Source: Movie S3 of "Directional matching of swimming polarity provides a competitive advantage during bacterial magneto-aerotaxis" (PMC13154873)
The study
The authors load magnetotactic bacteria into flat glass capillaries sealed at one end, so that oxygen enters only from the air-liquid interface (meniscus). They examine how cells gather into an aerotactic band under controlled magnetic fields. Fluorescence imaging also led them to examine behaviour under light.

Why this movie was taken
It is one of four recordings testing light exposure. The cells are non-magnetic ΔmamAB bacteria, which lack the operon needed to form magnetosomes; the band is a mixture of mNeonGreen- and mCherry-labelled cells. Imaging is dark-field at 200x, 25 fps, so bright specks are cells scattering light; no colour channel is shown. Dark-field light stays on throughout; green light (mCherry filter set, excitation 562/40 nm) is added from 5 s to 20 s. Yellow triangles are fixed reference marks, apparently for the initial band position. The meniscus is on the right in companion movies S1 and S2, and presumably here. No clock or scale bar is visible; the time between supplied frames is uncertain.

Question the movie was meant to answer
Does switching green light on or off affect the position of the aerotactic band, and if so, how?

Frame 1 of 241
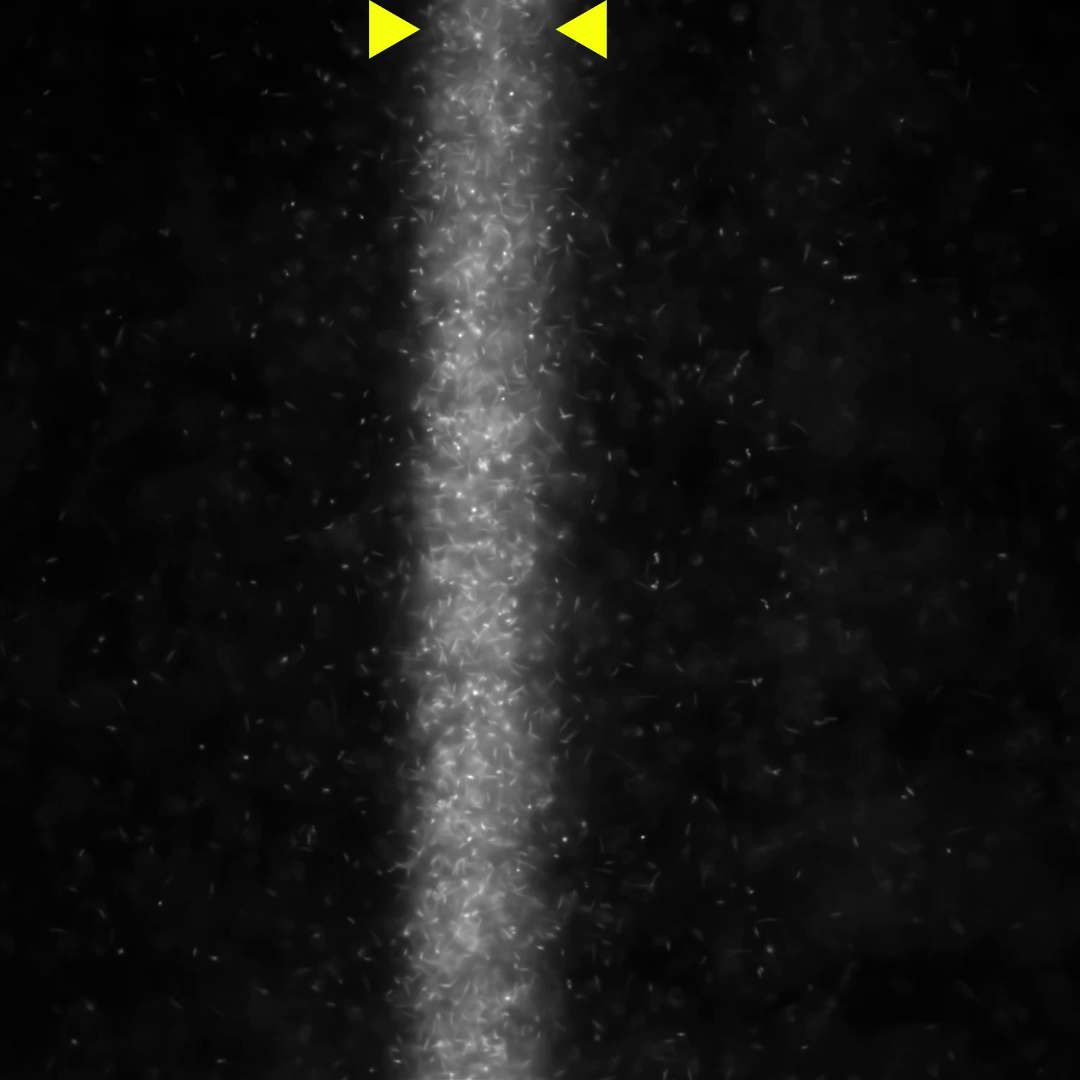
The bacteria are holding a dense aerotactic band at what is probably their preferred low oxygen level. Oxygen diffuses in from the meniscus, presumably to the right, while respiring cells consume it, so the band helps maintain the gradient it follows. *M. gryphiswaldense* has a flagellum at each pole and can swim either way along its axis. Known work indicates that chemoreceptor signalling through CheA and CheY triggers reversals when oxygen becomes too high or too low, trapping cells between the two. A steady band therefore reflects constant swimming and turning back, not resting cells.

These ΔmamAB cells lack magnetosomes and cannot align passively with a field, which leaves aerotaxis as the main guide. Consistent with this, the elongated cells in the close-up point in many directions. The band lies between the reference marks, with fairly well-defined flanks and scattered cells on both sides; one frame cannot show which are swimming.

This should be the baseline before green light. The experiment asks whether illumination moves the band. Light might change reversal behaviour directly, or alter respiration or generate reactive oxygen through pigments or the fluorescent protein. Bulk flow could also displace the band, but should carry all cells together.

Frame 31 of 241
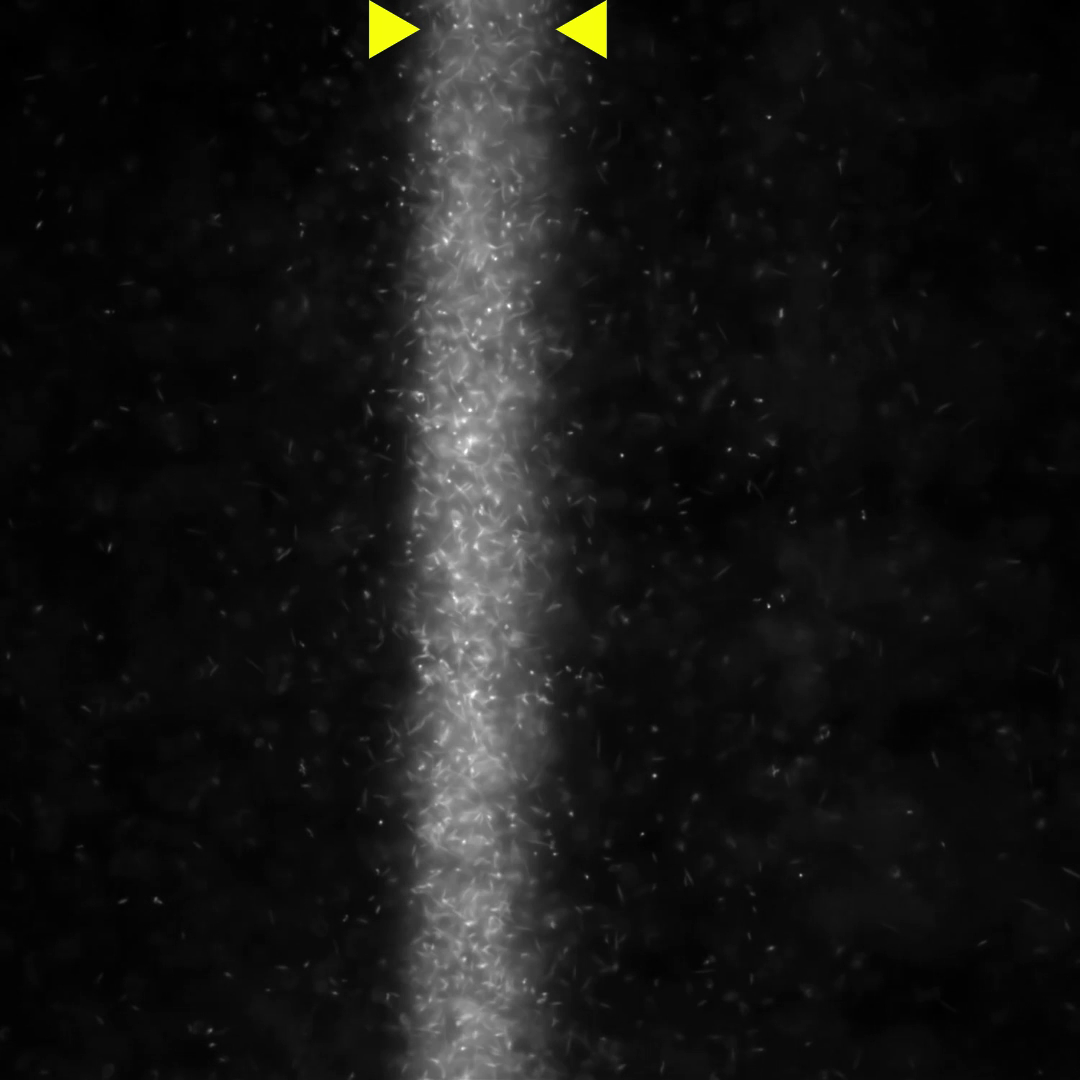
The band is nearly holding its position while the cells within it keep changing places, supporting the earlier idea that it is maintained dynamically. The arrangement of individual cells is different each time, yet the width stays nearly constant. Swimming cells are probably crossing the preferred oxygen zone and reversing on either side, so that losses and returns roughly balance. These frames are too far apart to follow single reversals.

The band does creep away from the presumed meniscus, by about a twentieth of its width and along its whole visible length. Such wandering in dark-field light alone sets the size that any light response must exceed; in the authors' companion recordings, bands also wander by a similar amount before any light is added.

Outside the band, most cells change position, but a few stay in place apart from slow jitter, so they are probably not swimming. They argue against drift of the field of view or strong bulk flow. A long, wavy chain or filamentous cell on the presumed meniscus side moves slowly toward the band, and faster than the band moves, so it has a motion of its own.

No light label has appeared yet, so this is still the baseline and says nothing about light sensitivity.

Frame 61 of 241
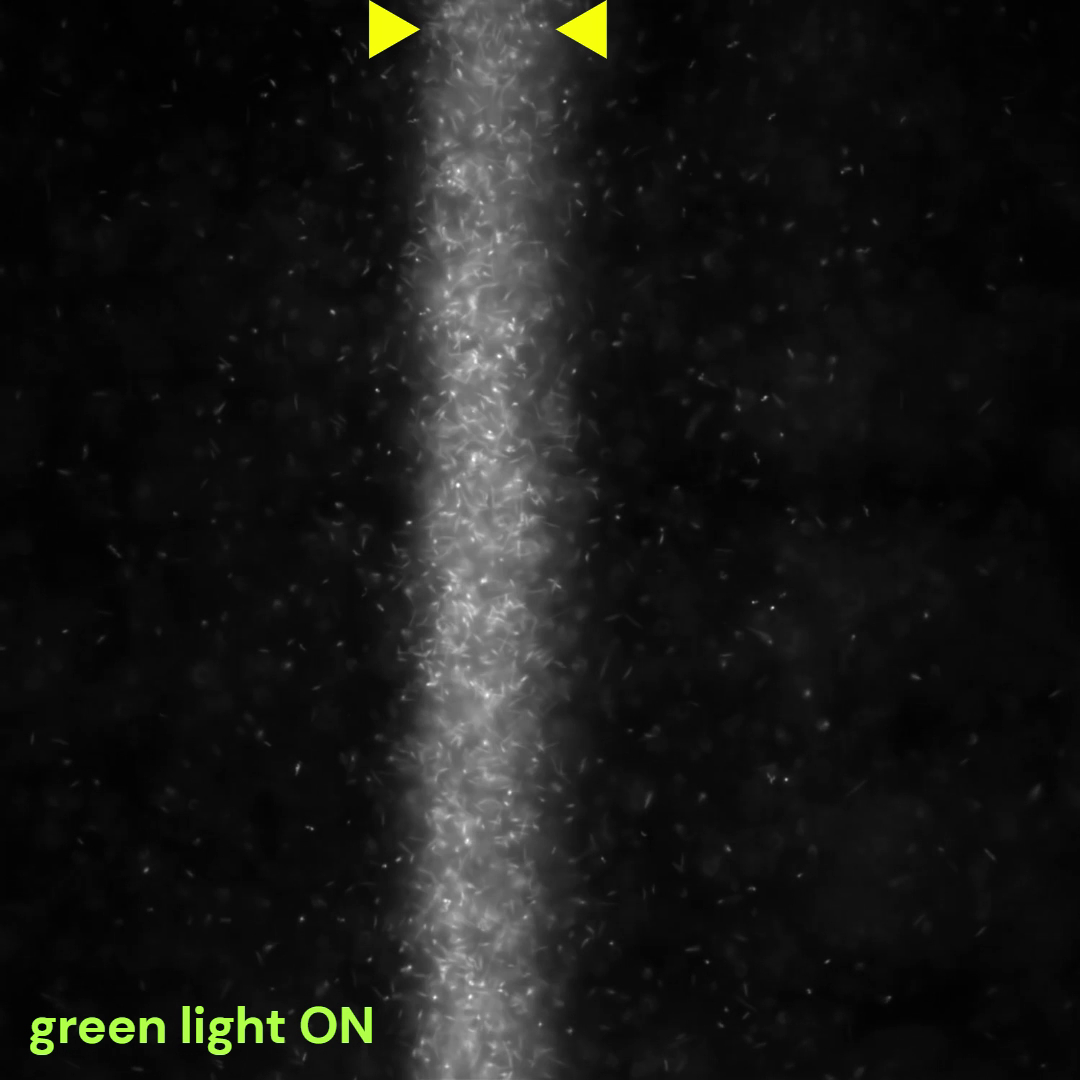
The band makes only a slight move during the first seconds of green light. Illumination was marked soon after the previous frame, so the earlier notes did describe the dark-field baseline; if the label marks the stated 5 s, the cells have now had about 4–5 s of light. They remain gathered between the reference marks and keep changing places, so swimming and aerotactic trapping continue. The cells show no abrupt scattering or stopping.

The band now sits nearer the presumed meniscus by about 7% of its width, along its whole visible length. The slow creep the other way stopped and reversed about a second or two after the label appeared. Non-swimming cells outside did not shift with it, which argues against stage drift. The timing fits a weak light effect, but the move is scarcely larger than the band's wandering before light.

In the companion blue-light recording of the same strain, the band had spread markedly and moved toward the meniscus by about 70% of its width after the same exposure. Green light causes nothing comparable. A slower effect remains possible: if light changed respiration, oxygen would have to redistribute by diffusion before cells followed it. A real shift toward the meniscus would suggest faster oxygen consumption or a higher preferred oxygen level.

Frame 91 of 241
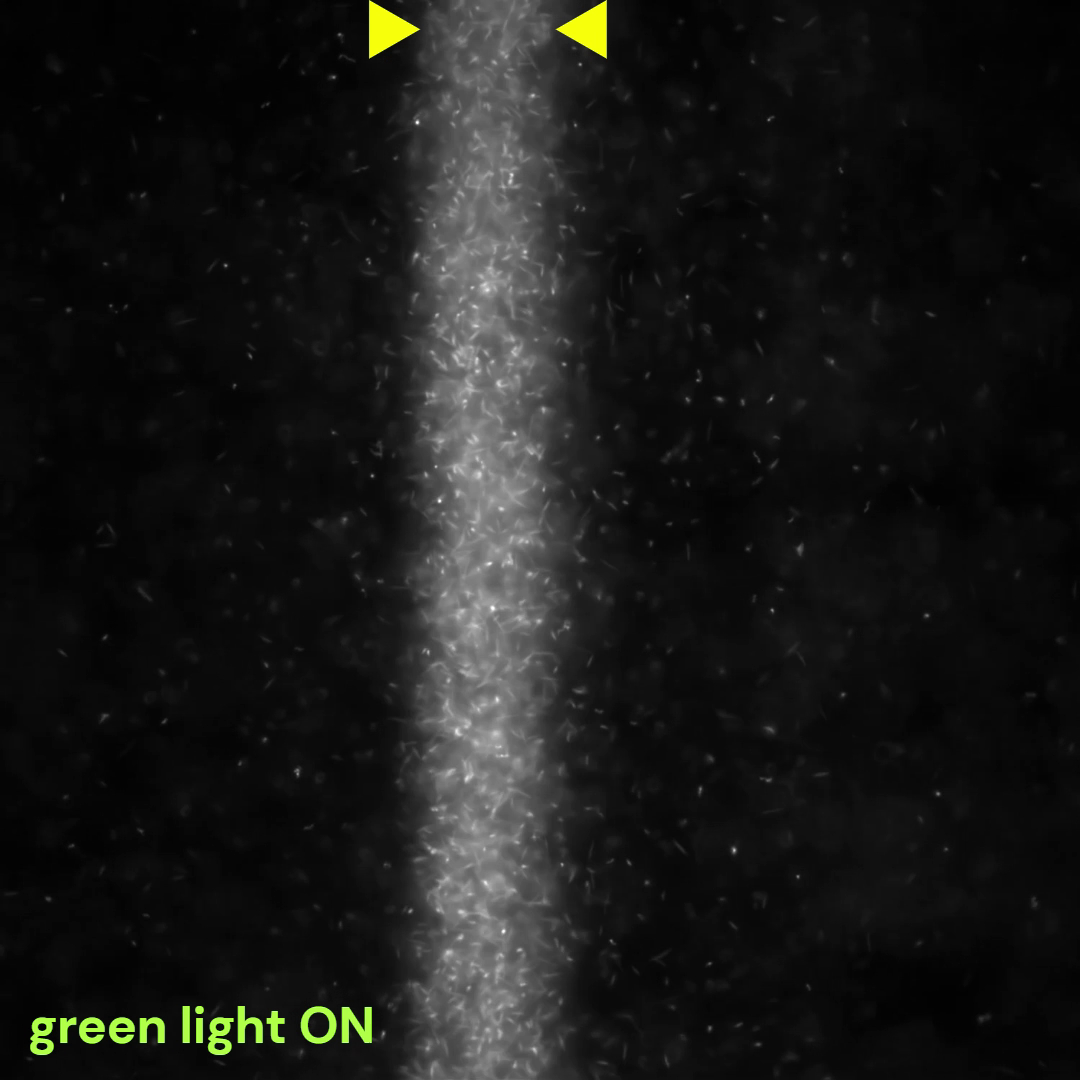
The band stays close to its place under continued green light, so the cells are still finding and holding much the same oxygen zone. They have now had roughly 10 s of light. Cells within and around the band keep changing places, so swimming continues.

The small shift toward the presumed meniscus has persisted and grown a little, by another 3% of the band's width, and is levelling off. The total since the last frame before light is about a tenth of a band width, probably only 3–4 µm judging from typical cell length. The flank on the presumed meniscus side accounts for most of the latest step, so the band is also becoming slightly wider. The shift is consistent along the band, but one recording cannot separate a weak light effect from slow wandering.

This also limits slower, respiration-based effects. Given known oxygen diffusivity, oxygen can spread over about 200 µm in this time, whereas the band is probably only 35–40 µm wide. A large, rapid change in oxygen consumption should therefore have moved it much farther. A small change remains possible, especially if the meniscus is far away and the full gradient adjusts slowly.

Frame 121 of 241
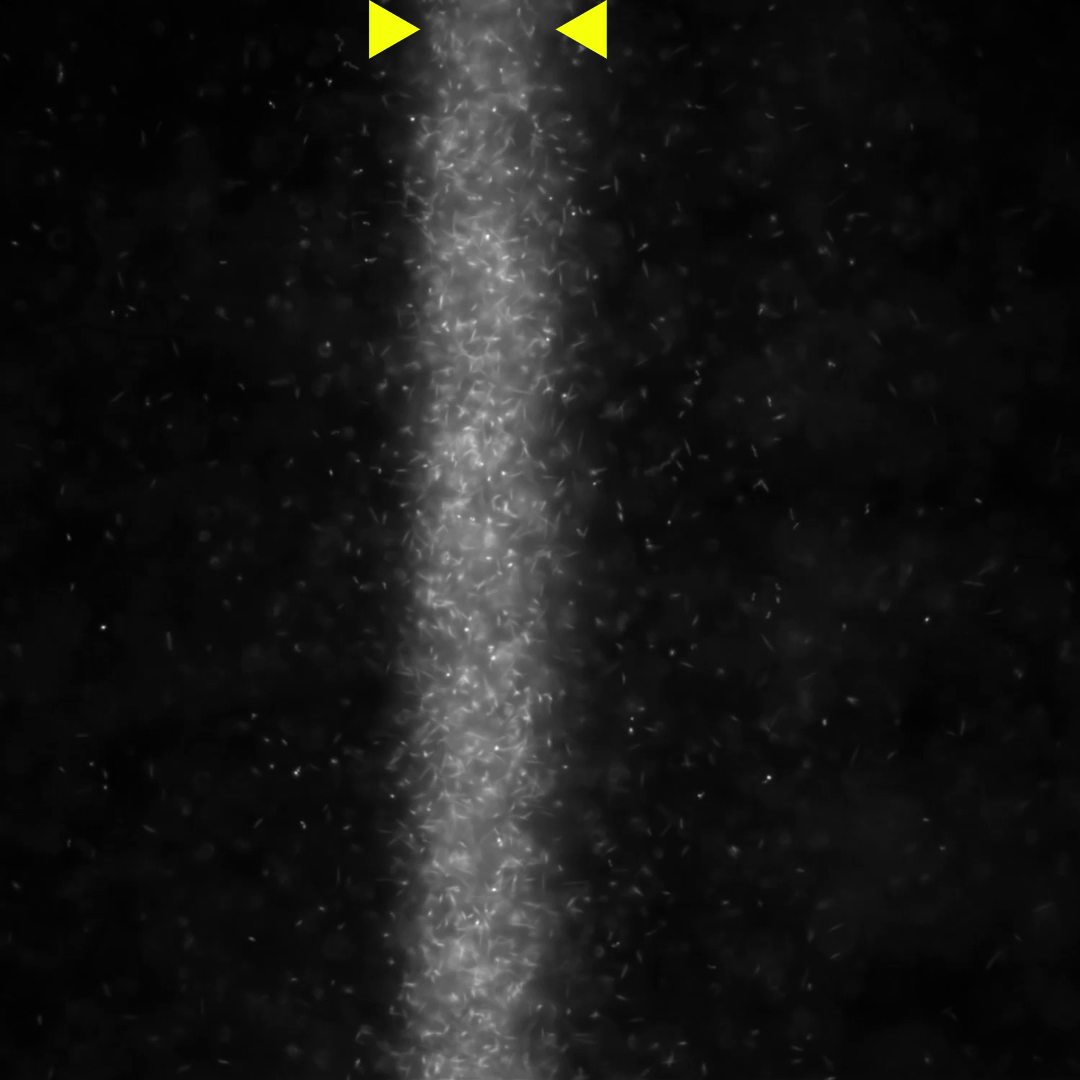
The band has come through the whole green-light exposure essentially intact and close to its starting place, so light has not strongly changed the cells' preferred oxygen zone. Cells keep changing places within it, while non-swimming cells outside do not shift together.

The small displacement toward the presumed meniscus has not gone: the band centre is still about 7% of a band width beyond the last frame before light. It has stopped advancing and slipped back slightly since the previous frame. The flank farther from the meniscus has moved outward while the opposite flank has stayed, so the band is about 6% wider than at the previous frame and its cells are less densely packed. Trapping may be slightly looser on the low-oxygen side, or a retreat from the meniscus may be starting there.

The light label has just disappeared. Matching it to the stated 5 s and 20 s gives about six frames per second.

Near 562 nm, light excites mCherry well but is poorly absorbed by flavins, the usual blue-light sensitizers. Any oxidants from mCherry, or direct effects on respiratory cytochromes, were probably too weak to alter swimming or oxygen use strongly. The response to switching off cannot yet be judged.

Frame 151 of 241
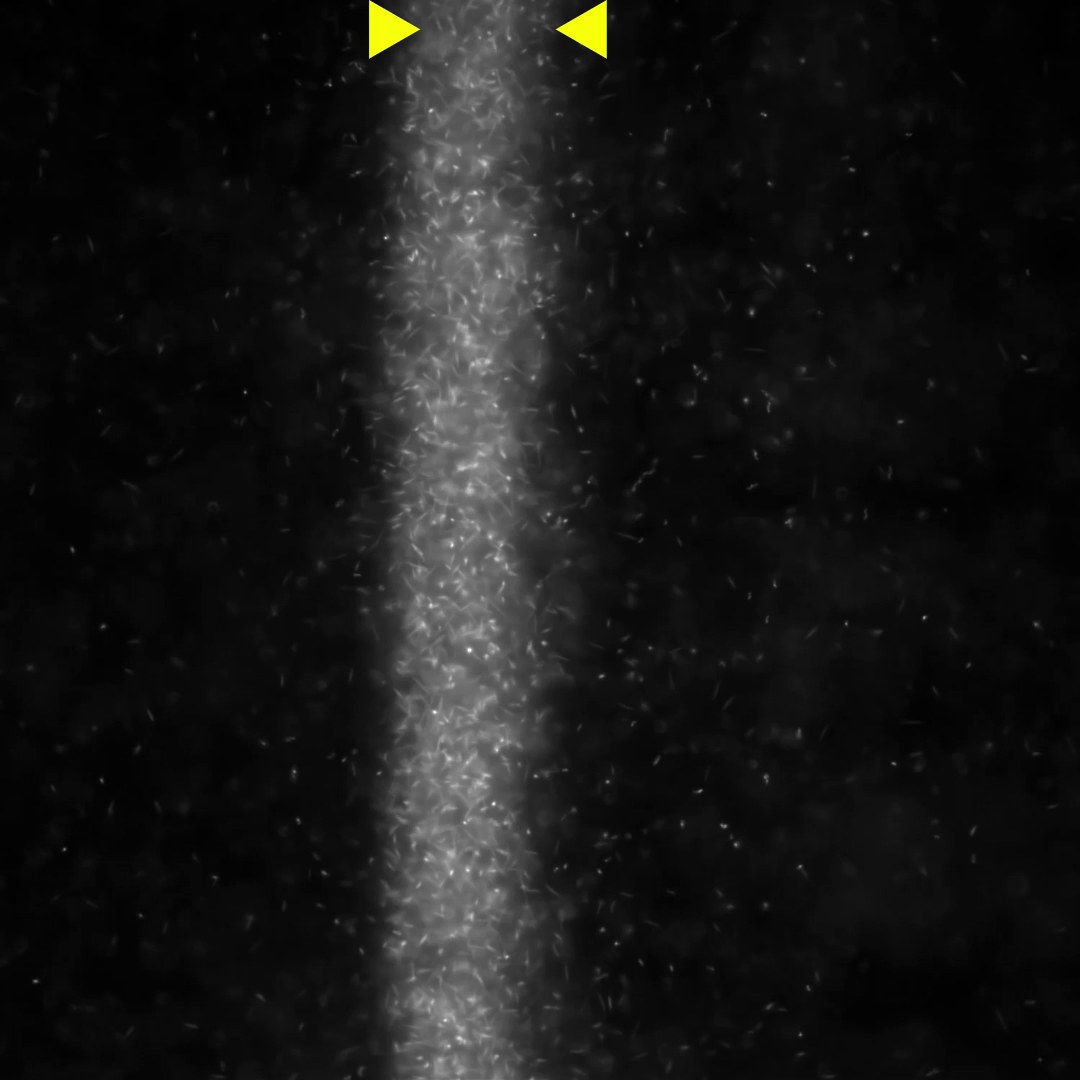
The band has now moved away from the presumed meniscus, by roughly a seventh of its width over about 5 s after green light ended. Both flanks shift together and the width hardly changes, so cells are still being held as one population. The movement builds up over these seconds instead of jumping at switch-off. It continues the slight slip already present late in the light period, but is several times faster.

If the cells are following oxygen, their preferred zone now lies deeper, meaning that oxygen consumption fell or the cells accept less oxygen. A small rise in respiration under green light, relaxing in darkness, could do this, but that is a guess: the band has already passed its starting position. A slow change in the oxygen gradient unrelated to light is equally possible.

Bulk flow looks less likely. Non-swimming cells just outside the band jitter but do not travel with it, and a capillary sealed at one end leaves little room for net flow. The long, wavy chain or filament beside the band moves the same way, but it was already moving toward the band during the light period, so it is not evidence of a new current.

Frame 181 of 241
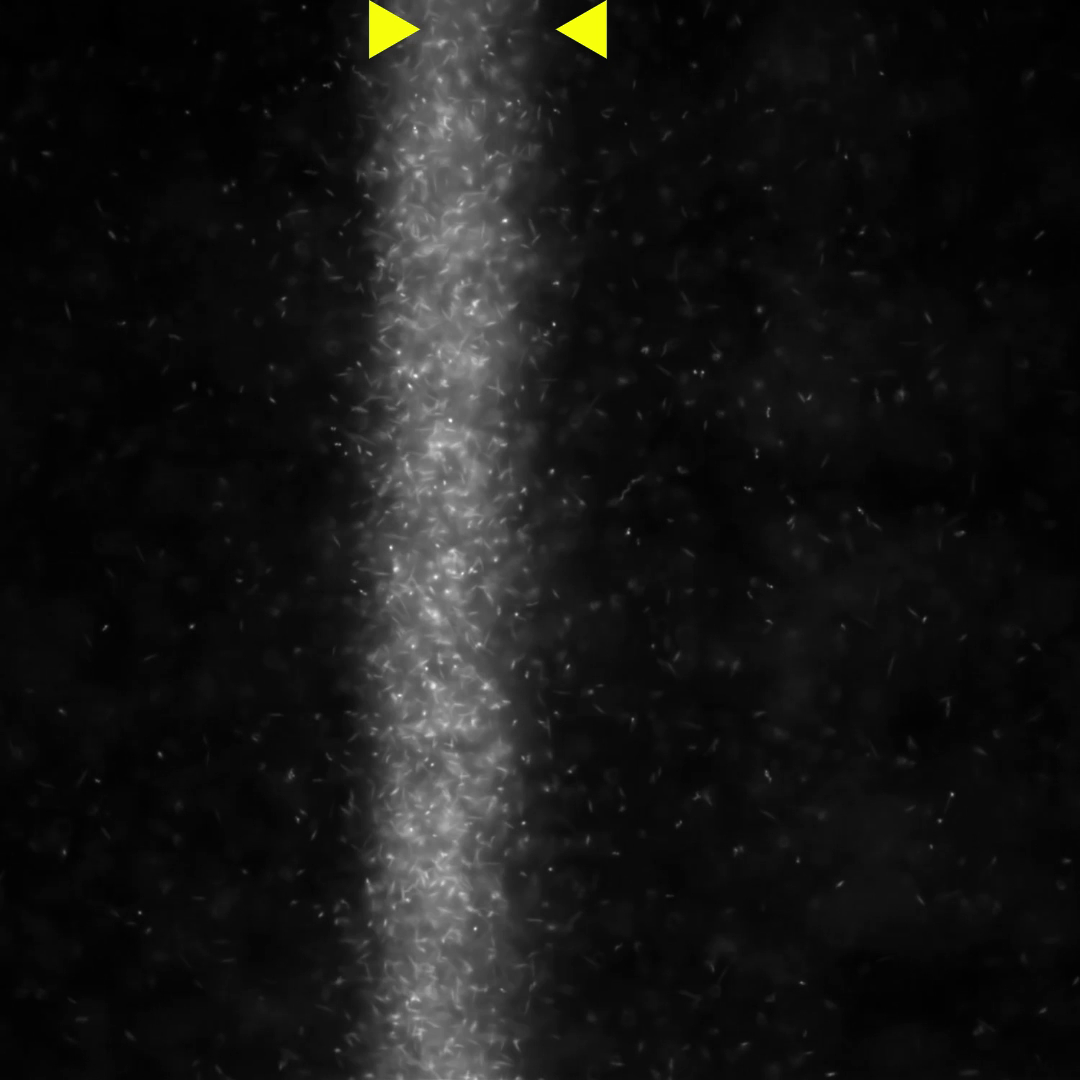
The band keeps sliding slowly away from the presumed meniscus, by roughly another seventh of its width over about 5 s, and lies clearly off-centre between the reference marks about 10 s after green light ended. It remains one compact population whose cells still point in many directions and keep changing places. Aerotactic trapping therefore persists while the zone holding the cells moves.

The band covers about as much ground as in the previous interval, with no return. A brief shock at switch-off should have faded, so a sustained cause is more likely. Cells could be following oxygen deeper if respiration has fallen since the light ended, but that is still a guess.

The long chain or filament beside the band barely advances here while the band moves about three times as far, so the two are not carried together. Non-swimming cells outside the band also fail to follow it. Both observations count against fluid carrying the whole scene, although flow at another depth cannot be excluded.

